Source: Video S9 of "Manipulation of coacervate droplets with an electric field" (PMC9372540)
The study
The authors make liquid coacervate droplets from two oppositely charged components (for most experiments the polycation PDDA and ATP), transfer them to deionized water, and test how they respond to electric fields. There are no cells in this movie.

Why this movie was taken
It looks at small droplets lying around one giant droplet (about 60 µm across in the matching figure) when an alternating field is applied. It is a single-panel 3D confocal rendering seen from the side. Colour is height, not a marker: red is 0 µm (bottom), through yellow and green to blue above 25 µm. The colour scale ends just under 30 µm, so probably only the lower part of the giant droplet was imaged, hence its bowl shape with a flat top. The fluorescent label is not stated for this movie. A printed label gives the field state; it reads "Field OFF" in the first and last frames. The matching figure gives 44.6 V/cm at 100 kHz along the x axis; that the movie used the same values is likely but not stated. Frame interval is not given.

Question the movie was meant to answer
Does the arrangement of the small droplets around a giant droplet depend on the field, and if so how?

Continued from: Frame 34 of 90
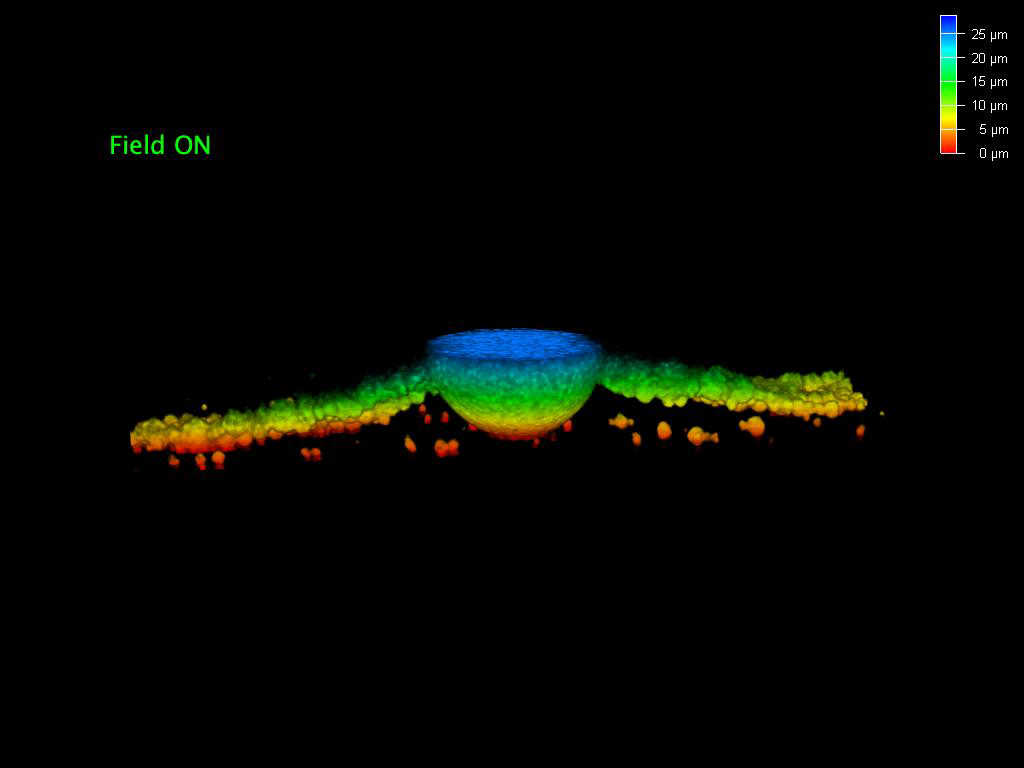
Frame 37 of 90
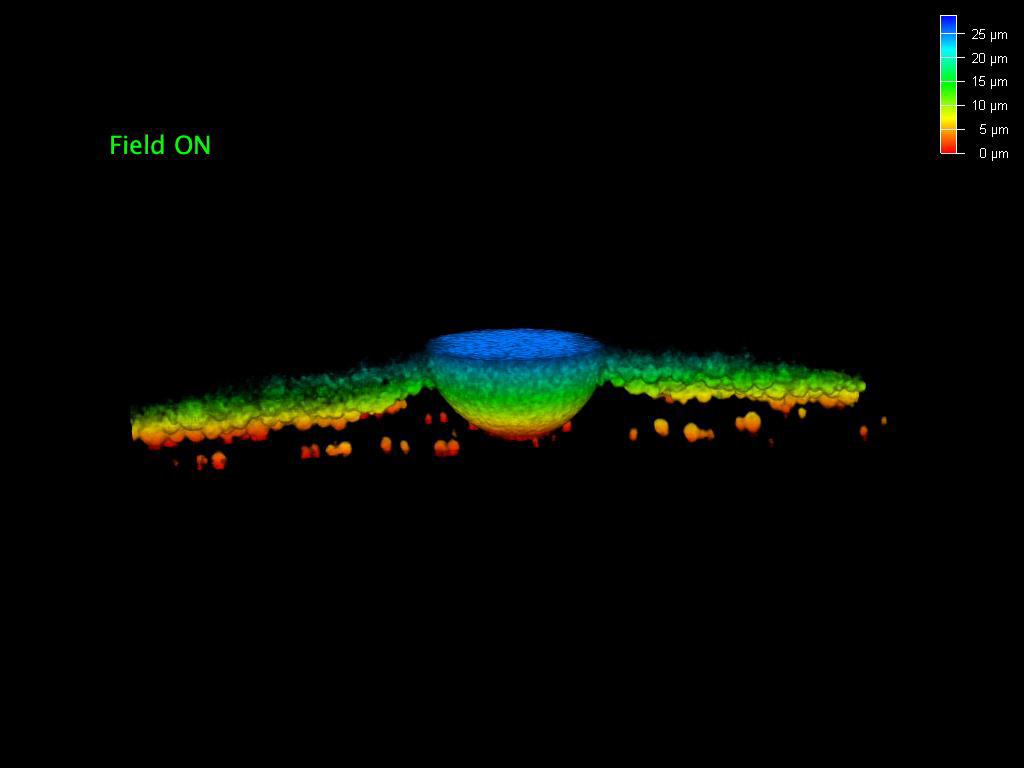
The second lift has now reached the outer parts of the rows. Both rise along their length but still slope down away from the giant droplet, from roughly 14-17 µm beside it to about 6-10 µm at their outer ends, and the row that stood higher in the first pulse again stands a few micrometres above the other. Its outer upper part climbs from below about 10 µm to roughly 12 to 15 µm, and two strands visible there close into one layered band, probably through sideways attraction between offset dipole chains. The lower row's outer underside stays near the floor. The repeated order and asymmetry suggest that droplet arrangement and load shape each row's profile.

A short cluster under the higher row's inner end is captured: it lifts, becomes a chain sloping up toward the giant droplet's flank, then disappears into the row or against the giant. That tilt fits field lines bending to meet a more polarizable droplet's surface. Meanwhile, larger clusters farther out stay low, probably because the pull there cannot overcome their weight.

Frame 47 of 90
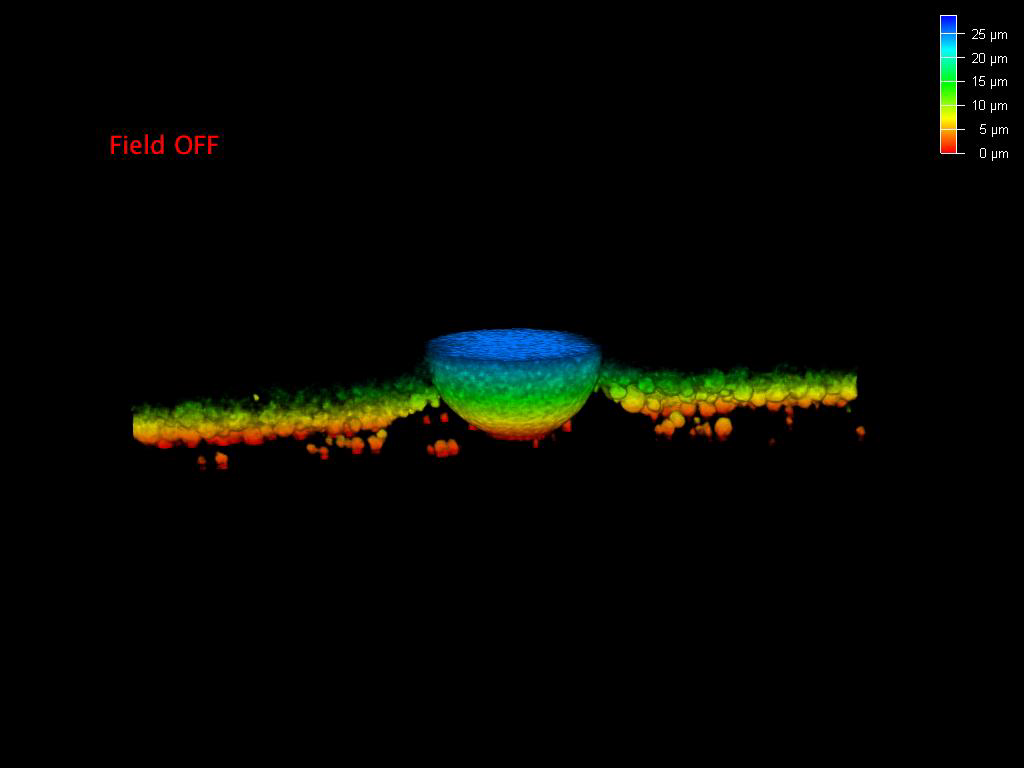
The rows settle into a near-steady lift, then lose it when the field stops. While it is on, both become flatter: each climbs steeply only near the giant droplet and runs almost level beyond, the higher row at about 10-12 µm and the lower at about 7-9 µm. The higher row gains a little at its outer end, while the middle of both rows settles by about 1-3 µm. Dipole attraction along the field and weight are probably close to balance.

Below both rows, stragglers join end to end into horizontal chains, as expected for dipoles aligned with the field. Under the higher row, separate clusters link through tiny droplets into one chain that stays near 5 µm. Linkage alone therefore does not lift droplets; they probably also need to be close to the giant droplet or to a row it supports.

With the field off, the higher row's upper part falls by about 3 µm, its underside bulges downward, and the chains break into separate round droplets. Even the smooth-looking bridges were therefore mostly field-held contacts rather than fusion.

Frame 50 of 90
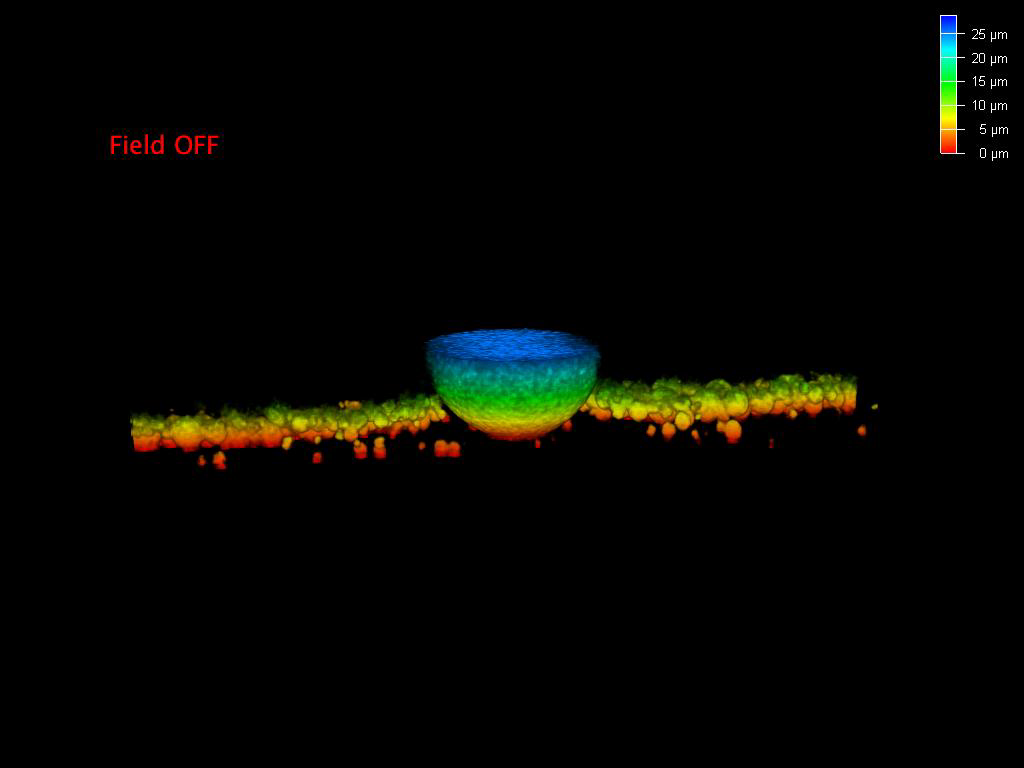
With the field still off, the droplets go through most of a second collapse much like the first, so repeated lifting has not locked them together. The higher row's upper part falls from about 11-16 µm to roughly 10 µm. Its hazy top, probably small droplets still sinking, drops until large droplets stand out as domes. The lower row's inner end sinks too, and the droplets reaching up the giant droplet's flanks come down on both sides.

The descent comes early and then slows, as expected when droplets reach the floor or rest on neighbours. Droplets already on the floor hardly drop, and the higher row comes down to meet those beneath it. Under the lower row, a loose clump gives way to separate droplets and small groups low down.

The bands keep their sideways position, again suggesting that gravity undoes the lift but not the gathering. Individual outlines survive two rounds of packing, with no clear fusion, and the giant droplet barely changes.

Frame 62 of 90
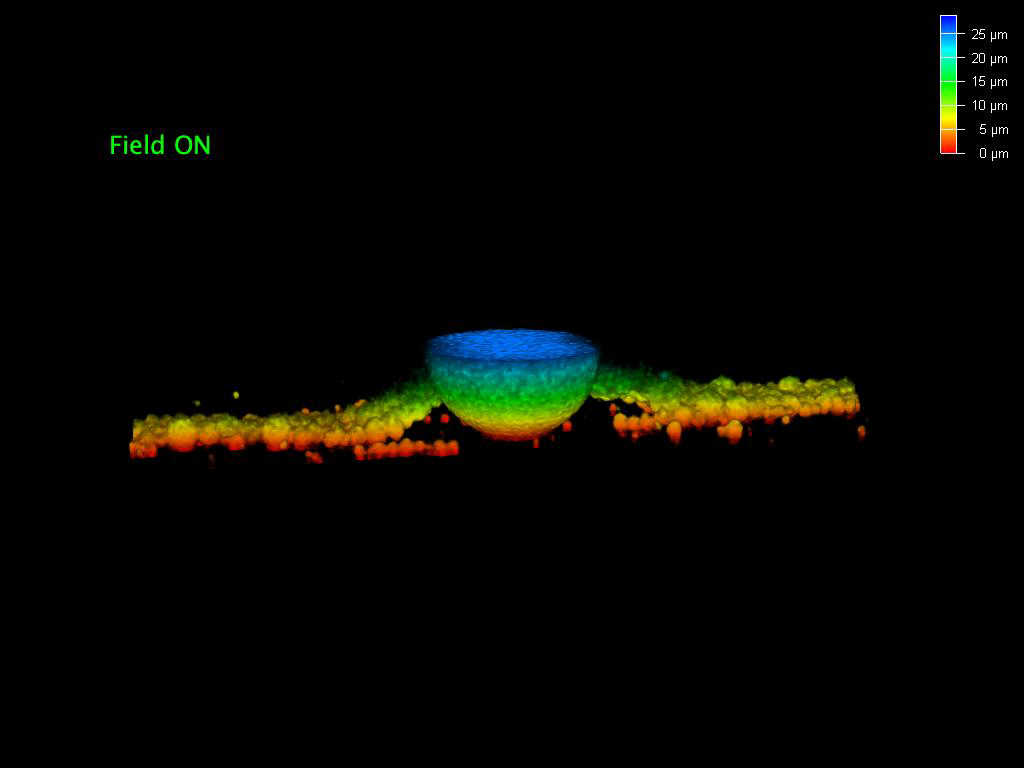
The third field pulse lifts the rows again, after the droplets finish their second fall. With the field still off, both inner ends keep sinking. Near the giant droplet, much of the lower row drops to about 3-5 µm. Droplets under the higher row's inner end also descend, and its pile slumps into a deeper, bumpier band. Most of this comes early, then the sediment nearly rests, apart from slow loosening of the bands.

Once the field returns, the inner ends quickly climb both flanks to roughly 10-15 µm and open water beneath them, while the outer stretches stay low. The slumped bands also tighten into narrower rows, probably through renewed dipole attraction.

Under the lower row, a pair on the floor near the giant's base stays put and becomes the inner end of a straight, beaded chain. The field can therefore align these droplets without lifting them. They may lie below the strongest pull, but the pair has kept its place within about 1 µm through every pulse so far, so it is probably stuck to the floor. The beads and the repeated lift again argue against wholesale fusion.

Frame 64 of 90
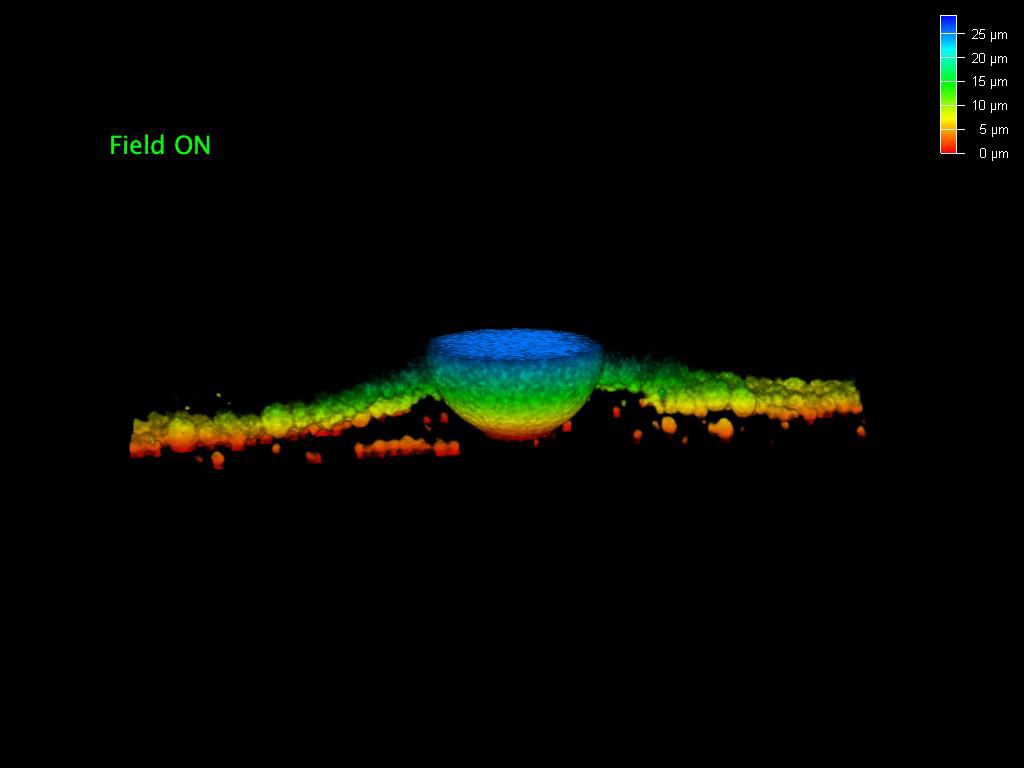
The third lift is spreading outward along both rows, repeating the earlier inside-out order at a similar pace in frames, so the droplets still polarize and link well after two collapses. The inner ends climb from roughly 10-15 µm to about 15-20 µm on the giant droplet's flanks. In the lower row, lift first bends the inner third upward, then reaches a large droplet farther out, which rises several micrometres to about 10 µm with little inward movement. The sag becomes a ramp while the outer end stays low, consistent with a pull passed from droplet to droplet.

On the side of the higher row, a low clump beneath the row's inner part rises into its underside, while larger droplets just below lag behind. Probably only those close enough to the row feel enough attraction to overcome their weight.

The straight chain under the lower row stays on the floor even as that row rises away. Alignment alone does not lift it, and its inner pair, fixed in place since early on, may anchor it there. Beaded outlines persist, without clear fusion.

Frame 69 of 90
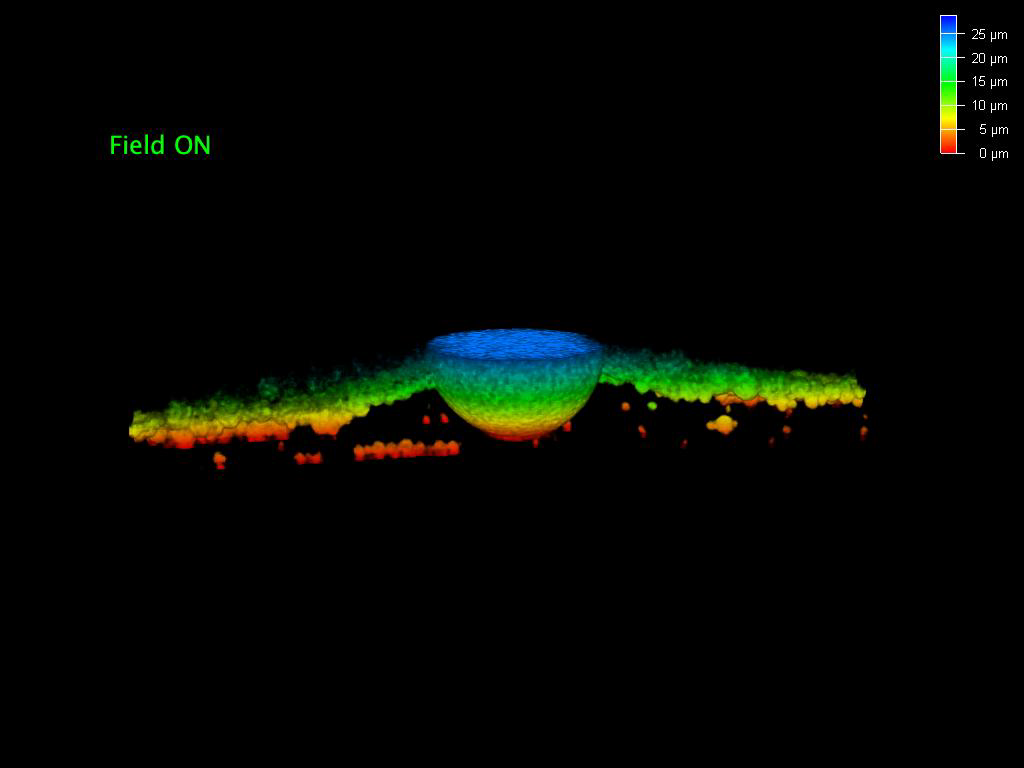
The third lift has reached the outer parts of the rows, again behind the inner ends, so this lag now recurs in every pulse. The higher row's outer half rises steadily by a few micrometres to about 10 µm and the row thins, though it still slopes down from about 17 µm beside the giant droplet. The lower row climbs mainly over its inner half and its outer part rises little; its outer tip begins to lift, but low droplets along the outer underside lag near the floor, probably where the pull barely matches their weight.

Capture beneath the higher row depends on closeness. A small cluster under its inner part climbs from about 5 µm, slowly at first, and merges into the underside within a few frames, while a larger cluster farther out, with small partners at its sides, rises only slightly. Probably the row's dipole attraction fades steeply with distance.

The straight chain under the lower row stays on the floor, and nearby singles form another short chain, so alignment again occurs without lift. Droplets remain beaded, with no clear fusion.

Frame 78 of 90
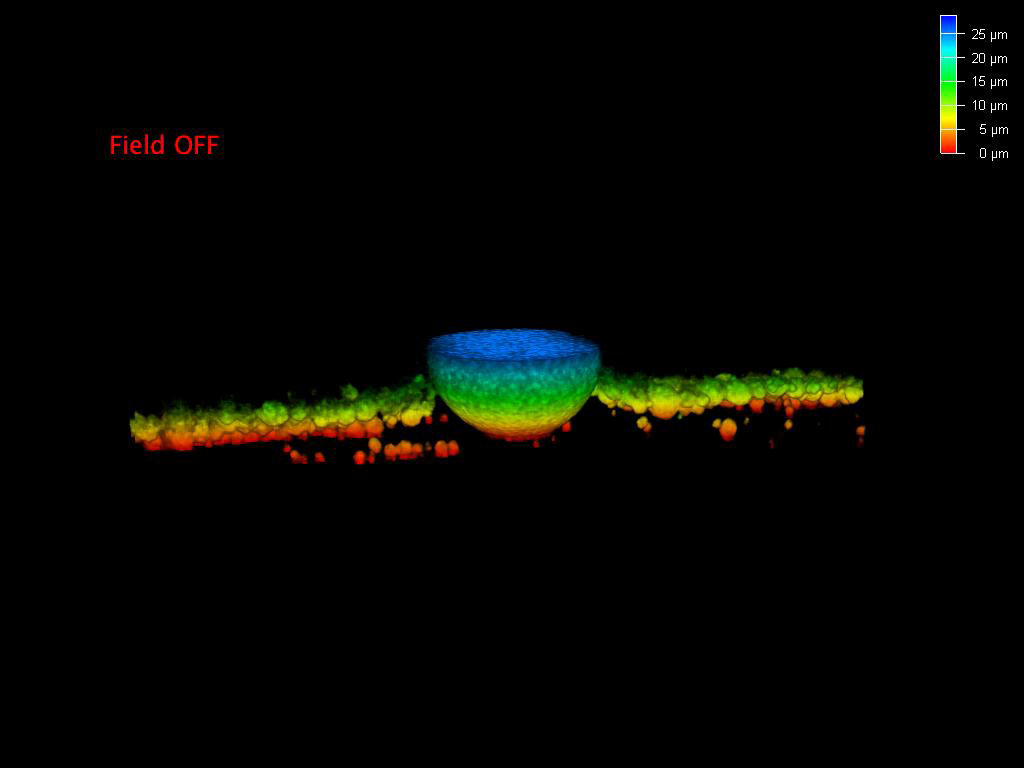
The droplets reach the top of a third lift, then lose it when the field stops. While the field is on, the higher row's outer half climbs from about 10 to 15 µm and its upper part becomes nearly level, near 20 µm over the inner two thirds, whereas the lower row barely changes and stays near 10 µm along its outer half, its pull and weight probably already close to balance. As the higher row rises, a low band near 3-5 µm is exposed along its outer half. It probably lies deeper in the chamber rather than being newly captured, so some droplets I called the row's underside may belong to it. The large cluster below also stays near 5 µm.

With the field off, the higher row's upper part quickly falls to roughly 10-13 µm and large droplets bulge beneath its inner part. The lower row's inner end sinks too. The straight floor chain, which had nowhere to fall, still splits into single droplets and short groups, and the large cluster loses most of its side partners. Gravity therefore cannot be what separates them. Probably their surfaces repel weakly, or Brownian motion parts them, once dipole attraction ends, without fusion; in the same study's chain-breakup movie (Video S6), chains also loosen within seconds.

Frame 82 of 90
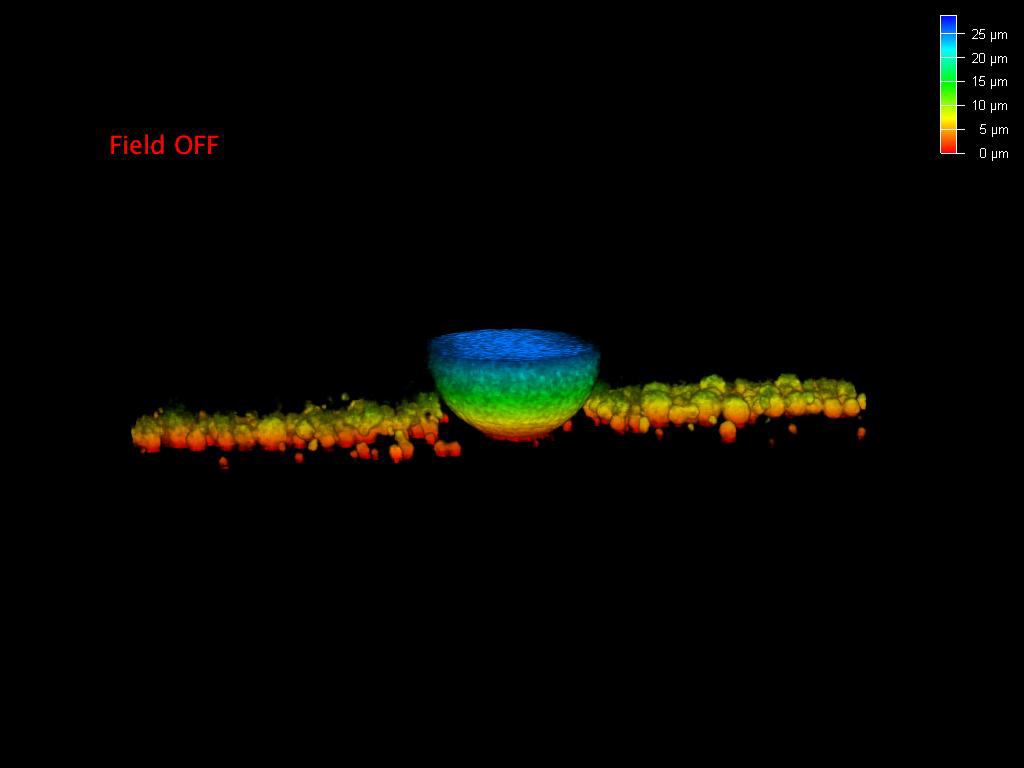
The droplets are falling out of their third lift much as they did after the first two, most of it early and then slowing. The higher row drops from roughly 10-13 µm to about 8-10 µm, and large droplets emerge as domes while a thin haze of tiny ones still lingers on top, as Stokes settling predicts. Its inner end, no longer held to the giant droplet's flank, sinks into a crowded pile with some droplets near the floor. The lower row's inner end also comes down, dropping droplets among the remnants of the floor chain.

The low band exposed in my last note disappears behind the falling row, which supports my guess that it lay deeper in the chamber and was not part of that row.

The large droplet below stays near 5 µm, probably already resting on the floor, and the row descends to meet it. Some floor droplets still sit in pairs with distinct outlines, so contact without the field brings no clear fusion either.

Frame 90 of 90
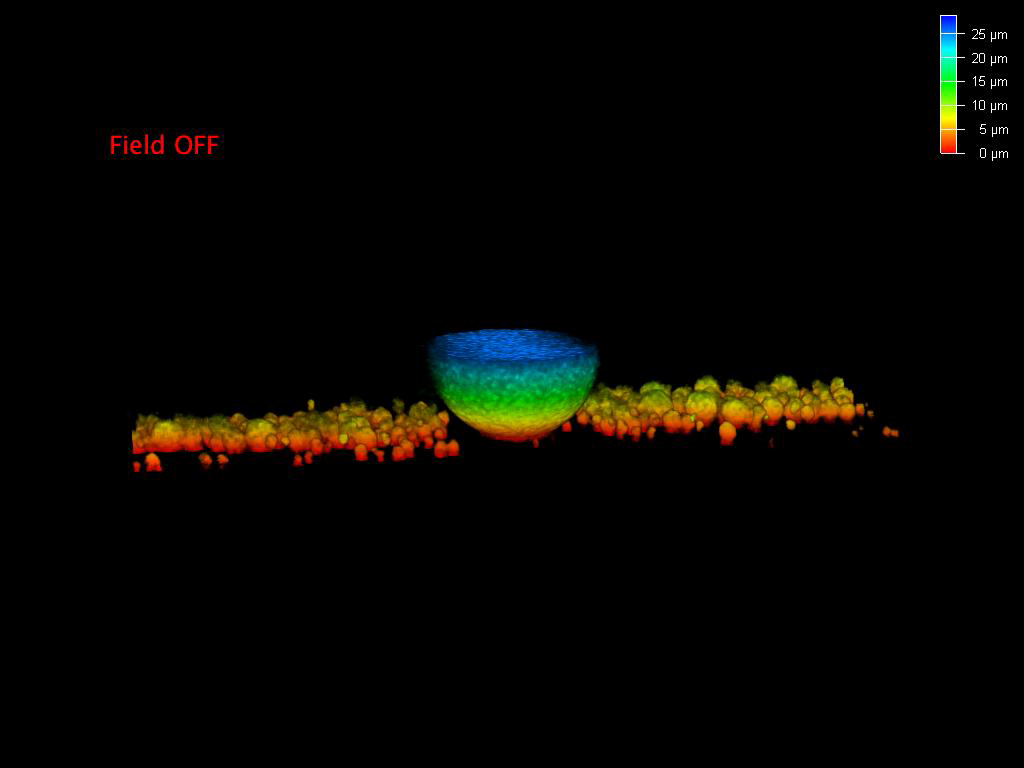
With the field still off, the droplets finish their third fall, and the sediment is now nearly at rest. The haze of tiny droplets over both rows thins and sinks, while the large domes near 8-10 µm hardly move, probably because they already rest on the floor or on neighbours. Beneath the inner end of the higher row, a few droplets drop within the first frames to the floor beside the giant droplet, then stay low.

Sideways change is slow. Small droplets shift between frames around nearly fixed large ones, as Brownian motion would predict, the bands widen by several percent, and a few droplets appear low beyond that row's outer end, having left it or drifted into view. The layer stays more crowded than the original scatter, with its gaps filled and droplets right beside the giant. In the same study's Video S6, chains left without a field spread toward an even scatter over about five minutes, so this gathering is probably temporary too.

The arrangement therefore depends on the field in two ways: lift against the giant's flanks needs continuous field, whereas gathering fades much more slowly. After three cycles the droplets remain distinct, and the giant droplet looks unchanged, so reversible dipole attraction remains the best explanation.

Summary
Coacervate droplets are membrane-free liquid compartments, probably PDDA/ATP here. Times are frame numbers, since the interval is not given. With the field off (frame 1), gravity holds small droplets in a loose scatter on the floor around the giant droplet. An alternating field probably polarizes them all, so dipole attraction strings them into rows while the giant droplet's field-facing poles pull neighbours inward and upward. By frame 3 the inner ends climb its flanks, and by frames 5-13 lift spreads outward, with the upper parts nearing 20 µm beside the giant. Both rows slope down to about 9 µm at their outer ends, one standing a few micrometres higher along its middle. Stragglers below align into chains without lifting. When the field stops (by frame 17), the rows sink and separate, large droplets apparently falling fastest, into low bands by frame 27. The cycle repeats twice: lifts are under way by frames 32 and 62, and collapses by frames 47 and 78. By frame 90 the sediment nearly rests, still more crowded than at the start, with droplets distinct and the giant droplet unchanged apart from reversible shifts of 1-2 µm.

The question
Yes, the arrangement depends on the field, and the movie shows this clearly. Field-on frames (3-13, 32-37, 62-69) show rows raised against both flanks of the giant droplet; field-off frames (17-27, 47-50, 78-90) show them falling and breaking up. Three repeats make coincidence unlikely. Lift needs continuous field, but gathering reverses slowly: the layer widens by only several percent in each later off period and still lacks the gaps of frame 1. The mechanism is answered only partly. Lift on both sides and chain alignment fit induced dipoles and dielectrophoresis, and the same study's Video S7 shows three free droplets lining up when the field comes on. Field-driven flow is not excluded, and one giant droplet at one apparent setting cannot show how the effect scales.

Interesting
1. Droplets pack tightly three times yet separate without clear fusion, and even the floor chain breaks into short groups and singles by frame 78. A crosslinked surface layer, as proposed for PDDA/ATP droplets in deionized water (PMC11338219), could let protocells touch reversibly without merging. Fairly confident, though small fusions could be missed. Test: mix populations carrying different labelled proteins or long RNAs, cycle the field and measure exchange, with and without a few millimolar salt; small molecules and short RNAs pass between unfused droplets anyway (PMC11338219).

2. Crowding outlasts the field, and later lifts start from it (frames 27-32, 50-62). Past pulses could thus prime protocell communities for faster assembly, but only briefly, since chains in Video S6 spread out within about five minutes. Confident of short-term persistence, unsure of priming. Test: time the lifts after different rest periods, with known frame intervals.

3. Lift is selective: droplets close to a row are captured (frames 37, 69), while some near the giant's base and the frame 64 floor chain stay low. This could sort protocells by position, size or composition. However, a pair near the base, which becomes the chain's inner end, holds its place within about 1 µm throughout, so floor adhesion probably explains part of it. Moderately confident of selection by closeness. Test: track individual droplets while varying voltage, and compare non-stick floors.

